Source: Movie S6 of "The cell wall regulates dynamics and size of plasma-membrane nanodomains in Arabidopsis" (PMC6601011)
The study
The authors image plasma-membrane proteins in hypocotyl epidermal cells of 5-day-old Arabidopsis thaliana seedlings, and test whether the cytoskeleton and cell wall influence how these proteins move and cluster.

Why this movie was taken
It compares two proteins in control seedlings and after plasmolysis, which separates the plasma membrane from the cell wall. Single particles are imaged by TIRF microscopy. Six labelled panels: top row pFLS2::FLS2-GFP (pathogen receptor), bottom row pPIN3::PIN3-GFP (auxin transporter), each under its own promoter. Columns, left to right: 1 h mock, 1 h 100 mM NaCl, 1 h 0.5 M mannitol. Grey is GFP signal; bright spots are labelled particles. The first frame has no overlay; the last has magenta lines, presumably the particle tracks. No clock or scale bar is visible in these two frames; the paper's track figures cover 60 s, but the movie's duration is not stated. The PIN3-GFP NaCl and mannitol panels look nearly identical in these frames and may be the same footage; this is unsure.

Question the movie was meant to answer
How do FLS2-GFP and PIN3-GFP particles move in the membrane in mock-treated and plasmolysed cells, and do the conditions differ?

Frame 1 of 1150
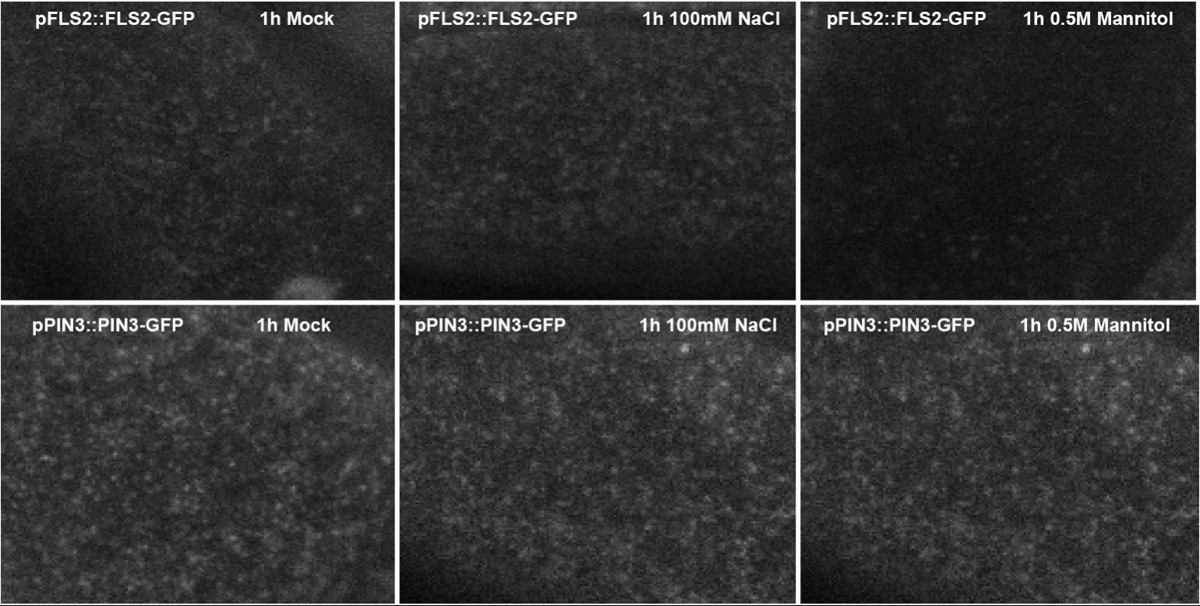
Both proteins sit in the outer plasma membrane of hypocotyl epidermal cells, a fluid bilayer that turgor normally presses against the cellulose-pectin wall, with the cortical cytoskeleton beneath it. FLS2 is a receptor kinase whose large leucine-rich-repeat domain projects toward the wall to detect bacterial flagellin; PIN3 is a multi-pass auxin exporter with little mass outside the membrane. In other work on plant membranes, wall contact restricts lateral diffusion (PMC3865442) and helps hold PIN proteins in small clusters (PMC7984064). Plasmolysis tests this: external solute draws water out, turgor falls and the membrane can pull away from the wall, probably loosening that restraint.

The cells have already had an hour of treatment, and both proteins are punctate rather than evenly spread. PIN3-GFP particles are dense in mock cells, while FLS2-GFP forms fainter puncta in mock and NaCl. FLS2-GFP is sparse and dim in mannitol, perhaps because retracted membrane lies partly beyond the shallow TIRF field, though expression or focus could also differ. No gap between membrane and wall is resolved, so plasmolysis rests on the labels. The PIN3 NaCl and mannitol panels agree particle for particle, as only one recording shown twice would, so they cannot be two cells. Mobility cannot be judged from one frame.

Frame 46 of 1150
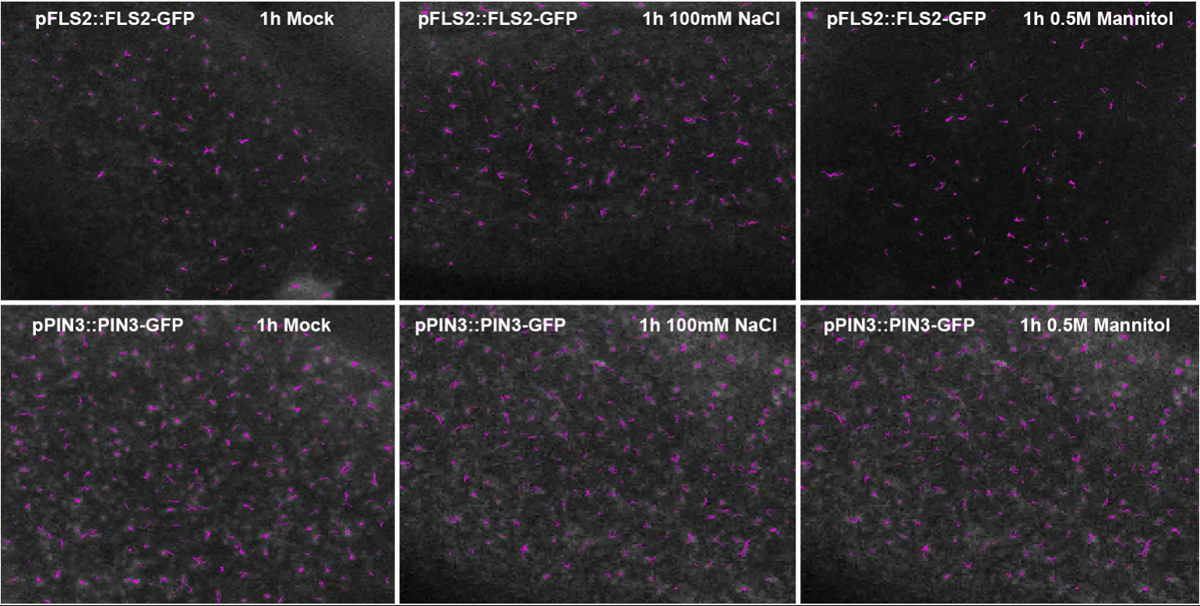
FLS2 and PIN3 particles are moving, but each stays close to where it was first detected. Tracks build up in every panel, yet by now they are mostly short, compact strokes with mixed orientations, and the cells themselves do not drift. That fits slow, local diffusion in the membrane better than motor-driven vesicle runs. The wall, crowding or lipid packing around each cluster may slow or confine the proteins, but so short a history cannot separate confinement from slow free diffusion.

The typical FLS2-GFP track is equally compact in mock, NaCl and mannitol; only the longest few reach farther in the treated cells. That is the direction expected if a loosened wall contact frees the receptor's outer domain, but differences in track duration or particle detection could also do this. FLS2 in the dim mannitol cell yields about as many tracks as in mock, so membrane there is still within the TIRF field, weakening my suggestion that retraction explains its dimness. PIN3-GFP tracks in mock are denser than those of FLS2 and already at least as long. The treated PIN3 panels develop closely matching tracks, as one recording would, so they cannot be compared as separate treatments.

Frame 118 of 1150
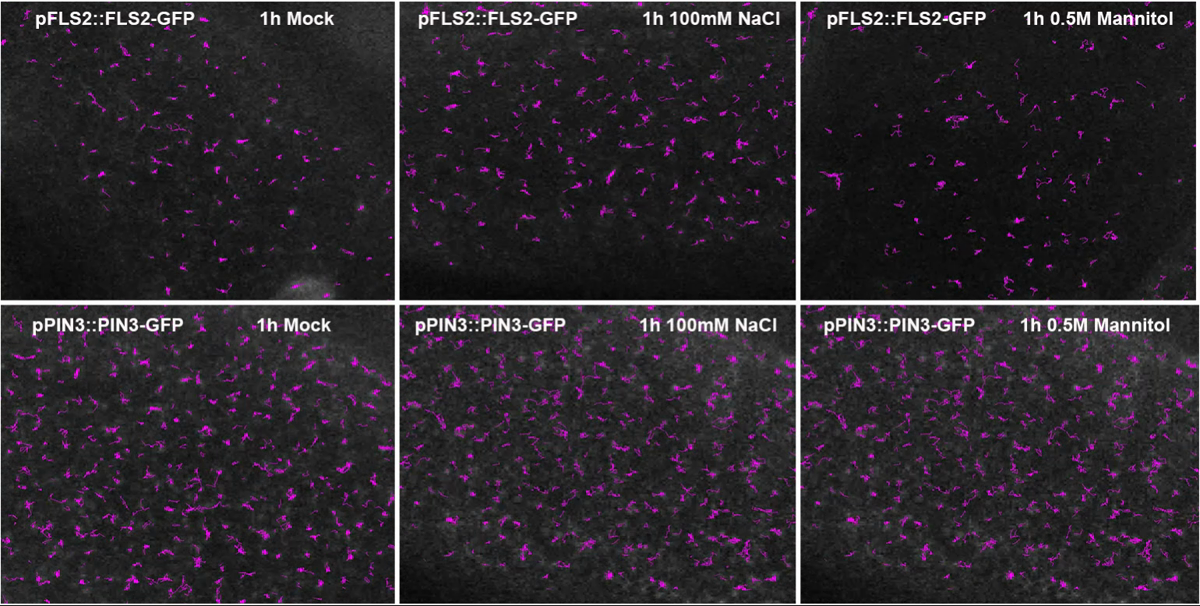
FLS2 and PIN3 particles keep wandering around their starting points: most tracks lengthen by bending and folding back, not by heading anywhere. That is how a protein jostled by thermal collisions in a crowded bilayer should move, and it argues further against transport along cytoskeletal tracks for most particles. Folding back does not by itself prove confinement, since free but slow diffusion also doubles back; separating them needs displacement measured against time.

In mannitol, FLS2 both extends existing tracks, some into hooks and loops, and starts about as many at new sites, so individual receptors remain detectable and mobile. Typical FLS2 tracks have nearly the same spread in mock, NaCl and mannitol, and mock has long tracks too, so any weakening of wall restraint does not show in the bulk of the receptors. PIN3 gains many tracks in mock as well, as new particles are detected while the diffuse GFP signal fades; bleaching probably makes single clusters easier to detect, though delivery to the membrane is possible. The two treated PIN3 panels still match.

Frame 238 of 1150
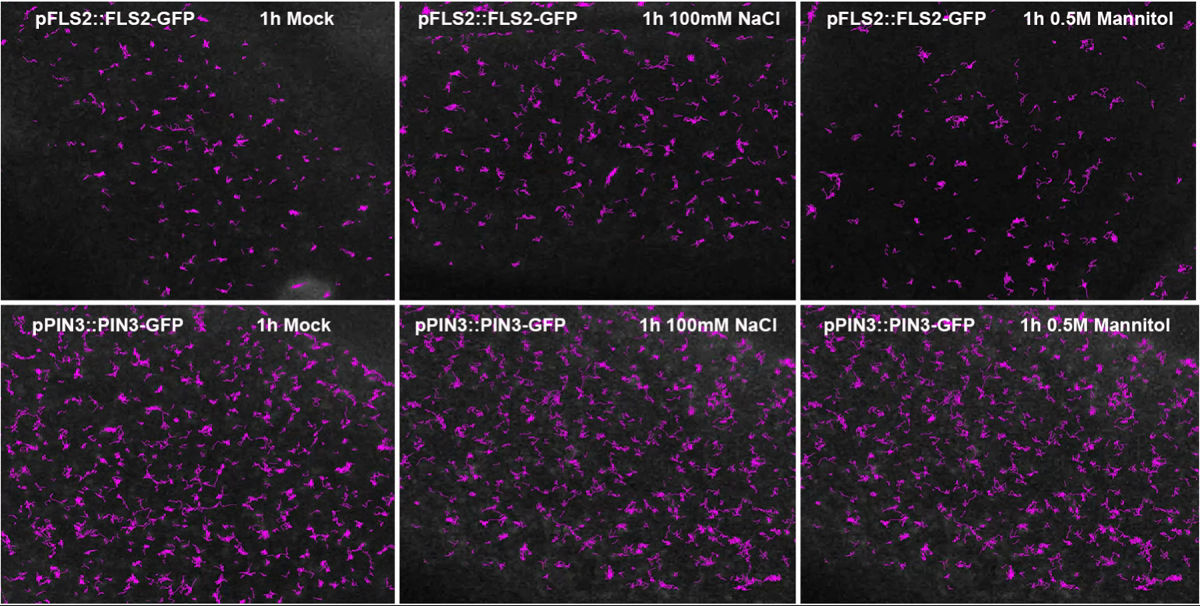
FLS2 continues to explore small membrane patches in every condition, while a few tracks in NaCl and mannitol now reach farther than any in mock. Most tracks have thickened without spreading much, and in mannitol some grow into long, winding paths beside others that remain compact knots. Averaged over tracks, mannitol is no wider than mock; NaCl is slightly wider, but its tracks are denser and more likely to touch. Plasmolysis may therefore loosen wall restraint for only some receptors, perhaps because some membrane stays attached: in other work on plasmolysed hypocotyl cells, strands and a reticulum remain fixed to the wall (PMC5853952). Compact tracks still do not prove confinement: doubling the elapsed time would widen even free diffusion only about 1.4-fold, and bleached particles stop adding to their tracks.

PIN3 in mock also produces bent, extended tracks, and new tracks of equal age spread somewhat wider than those of FLS2. Some of that length may be neighbouring tracks overlapping, and the growing coverage records accumulated history rather than more PIN3, since its diffuse signal keeps fading. The treated PIN3 panels still match.

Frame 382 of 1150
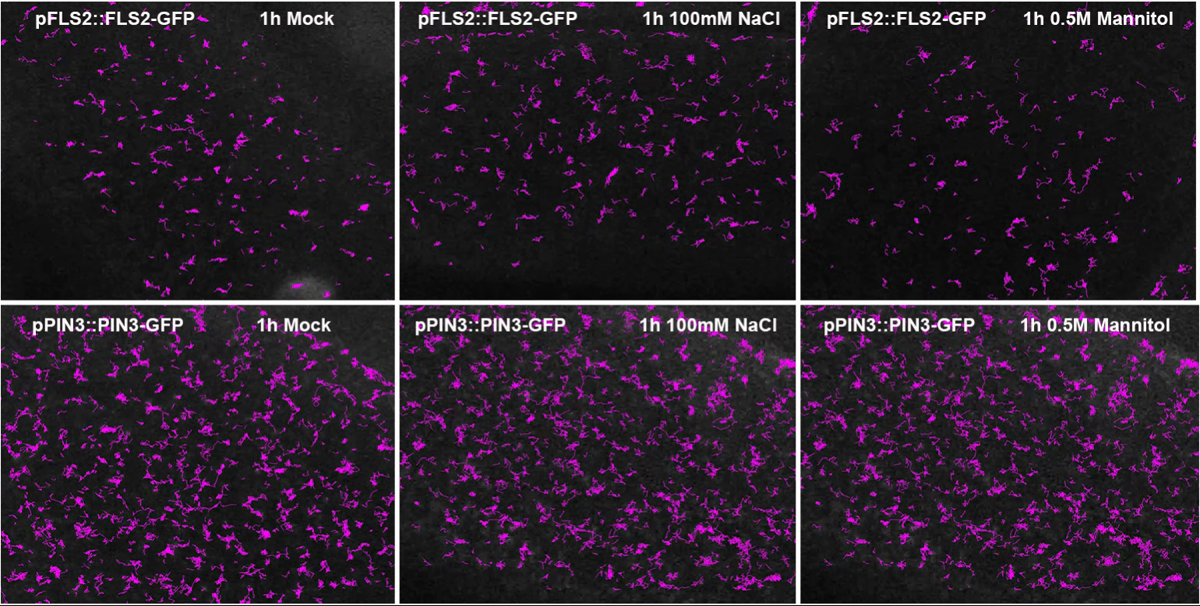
FLS2 is still adding recorded movement, but more slowly, and unevenly between cells. In mock, many compact tracks thicken or sprout short extensions, enlarging the tracked area by nearly a third; in mannitol the gain is about a fifth, again mostly beside existing tracks. FLS2 in NaCl almost stalls. The receptors there have probably not stopped moving. More likely, most labelled clusters have bleached or fallen below detection, so their drawn tracks simply persist. Few FLS2 tracks start at wholly new sites, giving no sign of rapid replenishment by secretion or by diffusion from unbleached membrane, although dim arrivals could be missed. The case for wider wandering after plasmolysis has not grown stronger.

PIN3 is still being tracked: its tracks fill more of the gaps in mock and in the treated panels, mainly as short, bent additions. PIN3 began as a denser population, so a larger detectable reserve probably outlasts bleaching. This slower loss of signal does not show that PIN3 is more mobile than FLS2. The two treated PIN3 panels continue to match.

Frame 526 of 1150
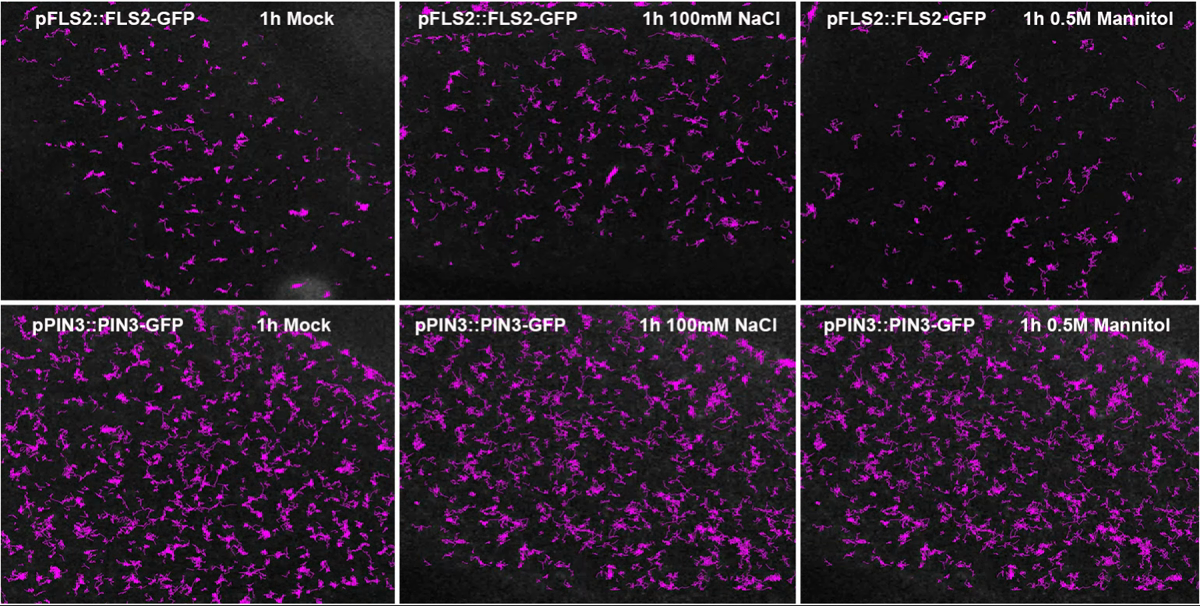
FLS2 starts a directed run in the mock cell. From about frame 475, near one flank of the tracked membrane, a bright FLS2-GFP body moves along a path that zigzags at first and then straightens, going about five times as far as a typical FLS2 track spreads. Its signal travels at the growing tip, so this is one moving body and not separate tracks joined in the overlay. The distance suggests a vesicle or endosome just beneath the membrane, perhaps on actin or microtubules, although an unusually mobile membrane cluster is possible.

FLS2 in NaCl also becomes active again: after the earlier lull, short tracks appear from about frame 430 across the cell, many at new sites. Some FLS2 therefore remained detectable or arrived by secretion or diffusion; a small change in focus or detection could also restart tracking. Mock gains modestly elsewhere and mannitol gains little, so neither adds evidence about wall restraint.

PIN3 still gains short, bent tracks, more slowly than before, and many gaps between tracks remain open. Particles still bright enough to follow may be larger clusters, which could bias any late comparison. The treated PIN3 panels still match.

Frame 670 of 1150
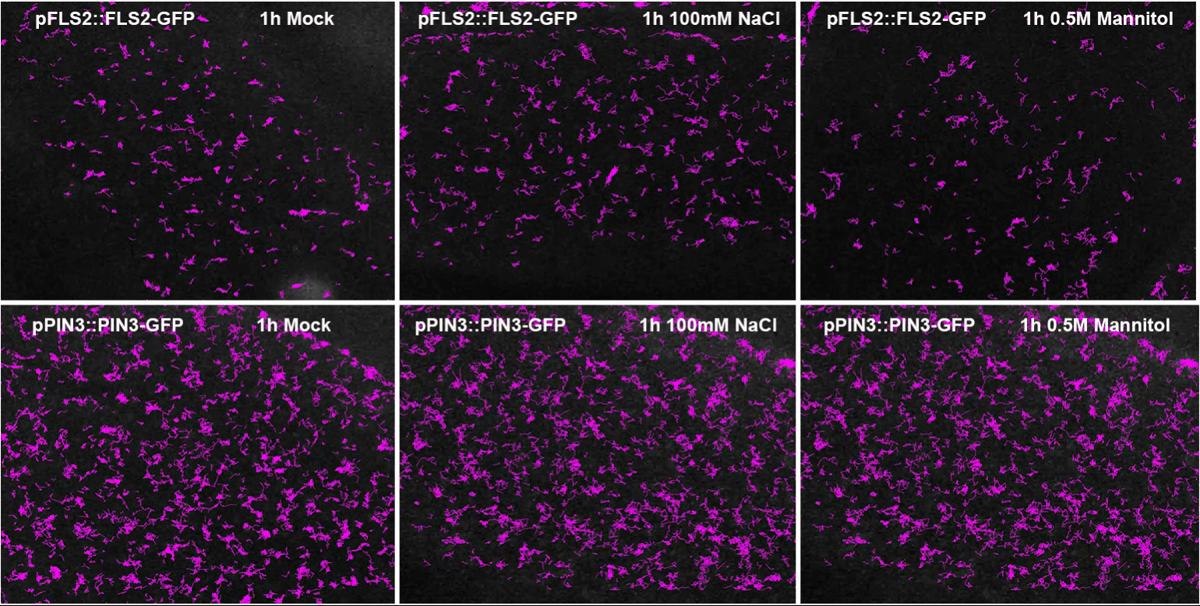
FLS2 completes its directed run in mock cells. The bright body that set off earlier continues along the flank of the tracked membrane until about frame 600; a brighter spot then sits just beyond the path's end and hardly moves, probably the same body. A second bright FLS2 spot near it makes a shorter, slower run out of a compact track and also halts. Moving and then pausing fits vesicles or endosomes on the cytoskeleton, and in other work FLS2 undergoes constitutive endocytosis even without flagellin (PMC11268883). Brightening on stopping could mean the body comes closer to the membrane, or that a second cluster is there. No endosome or cytoskeleton marker tests this. My earlier argument against directed transport therefore holds for most tracks, not all, and extended FLS2 paths are not unique to plasmolysed cells.

FLS2 in NaCl and mannitol keeps adding short tracks slowly, mostly beside older ones, so wall loosening gains no new support. PIN3 still adds short, bent tracks in mock and treated cells, consistent with its detectable pool running down slowly, and its two treated panels still match.

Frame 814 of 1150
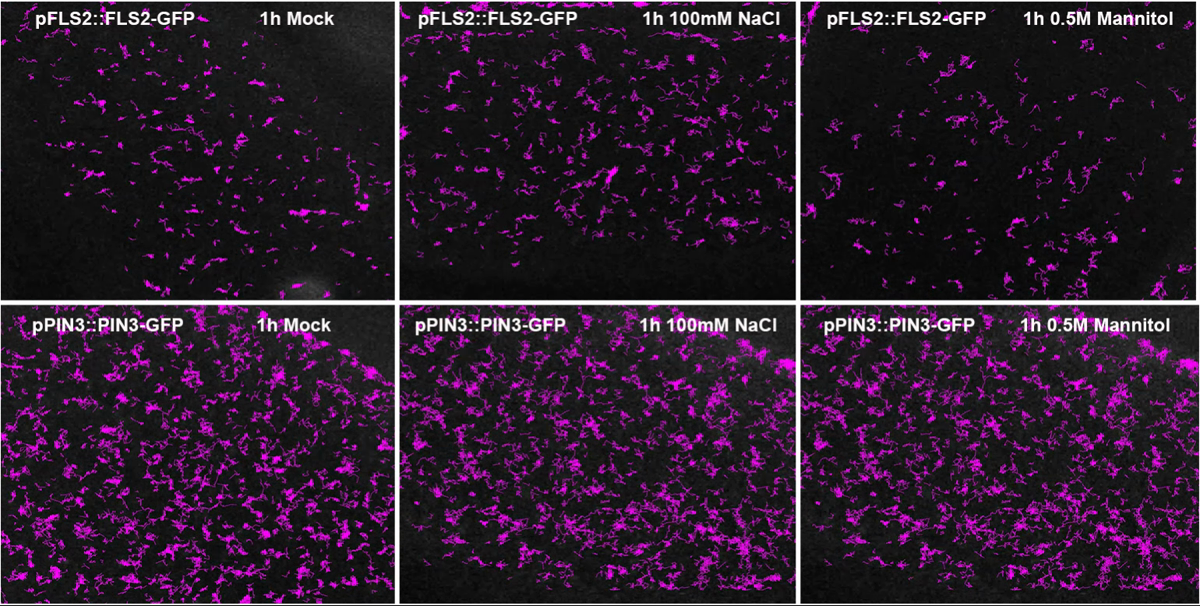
FLS2 slows almost to a halt in mock and mannitol cells but keeps moving visibly in NaCl. Mock and mannitol gain only a few short pieces, and the mock run has not lengthened, so its bright body stayed put or faded. FLS2 in NaCl adds some thirty short tracks and extensions, many around older tracks in the middle of the cell. A larger detectable pool could explain this, since NaCl began with more FLS2 tracks than the other two cells; it need not mean that salt makes the receptor more mobile.

PIN3 also continues, with dozens of short, bent additions beside existing tracks in mock and treated cells, but few at new sites because little open membrane is left between tracks. Its pool is therefore diminishing, most likely by bleaching, and not yet exhausted. Any unbleached protein arriving by secretion or lateral diffusion is too sparse or dim to bring the signal back up. The comparison of wall restraint still rests on the earlier FLS2 tracks, and the matching treated PIN3 panels add no independent test.

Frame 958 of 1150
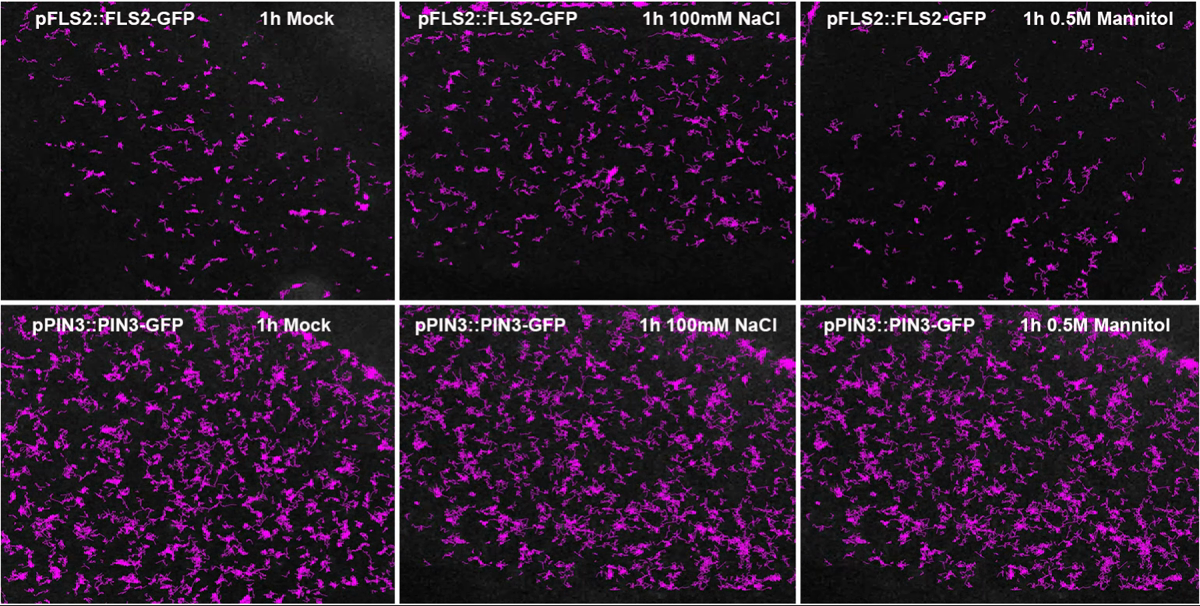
FLS2 is still moving detectably in NaCl: new short tracks and side branches appear, especially around the thick track in mid-cell, at a slightly higher rate than in the previous interval. FLS2 in mock adds only a few pieces, and in mannitol practically none. PIN3 keeps adding short, bent extensions in mock and fewer in the treated panels. The quiet mannitol cell does not mean its receptors have become immobile, because a still-visible but stationary cluster should remain as a bright spot, and few spots rise above the noise there. Bleaching remains the likeliest cause, although tracking thresholds could also discard dim or brief particles.

The weak refilling fits slow exchange within the membrane. In other work only about 19% of FLS2-GFP and 13% of PIN2-GFP fluorescence was mobile over 60 s after bleaching (PMC3865442). If this movie spans about a minute, as the paper's track figures do, little replacement would be expected even in healthy cells. The uneven late additions therefore say more about how much labelled protein remains than about plasmolysis, and the case for looser wall restraint on FLS2 stays modest.

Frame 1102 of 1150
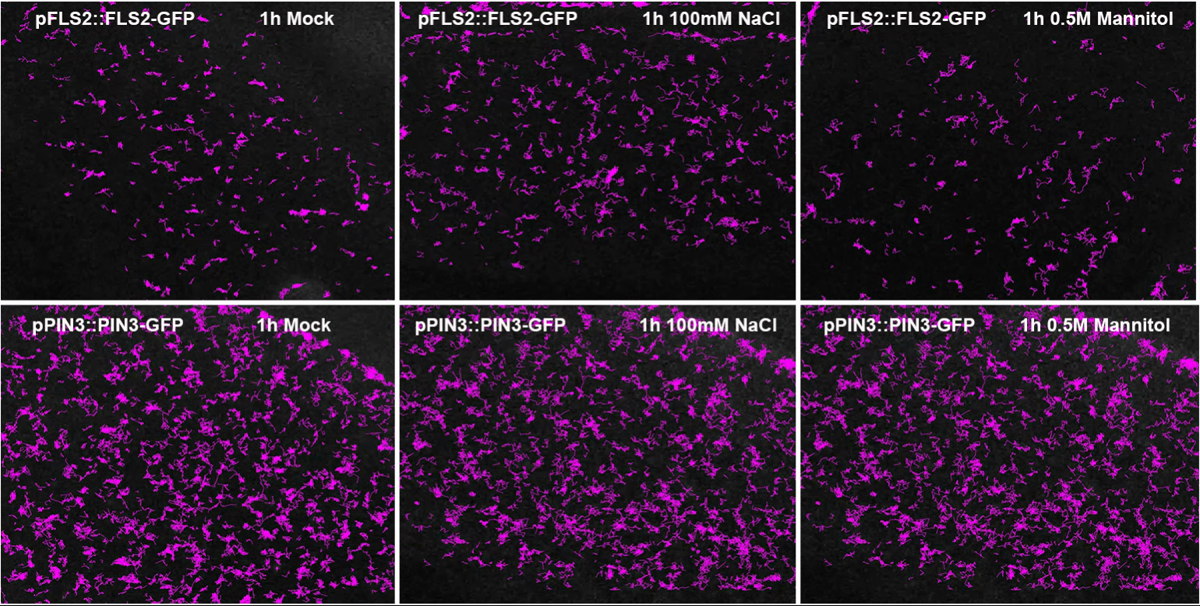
FLS2 is still occasionally detectable and mobile in all three cells. In mannitol, after a quiet interval, short tracks reappear; one bridges a gap between older tracks, completing a nearly straight row near one edge of the tracked area. Most of that row was already in place, built piece by piece from separate local tracks over most of the movie. It is therefore unlike the mock run, in which one bright body travelled the whole way, and gives no evidence of directed transport under mannitol. In NaCl, FLS2 adds more short extensions, mostly beside existing tracks, and mock adds very few.

PIN3 continues to add short, bent extensions in mock and treated cells at a declining rate, so its detectable pool is low but not empty, and its treated panels still match. Overall, FLS2 may wander farther after wall contact is loosened, since a few of the longest early tracks lie in NaCl and mannitol, but typical tracks do not differ clearly by eye. Whether PIN3 responds differently to NaCl and mannitol cannot be judged here.

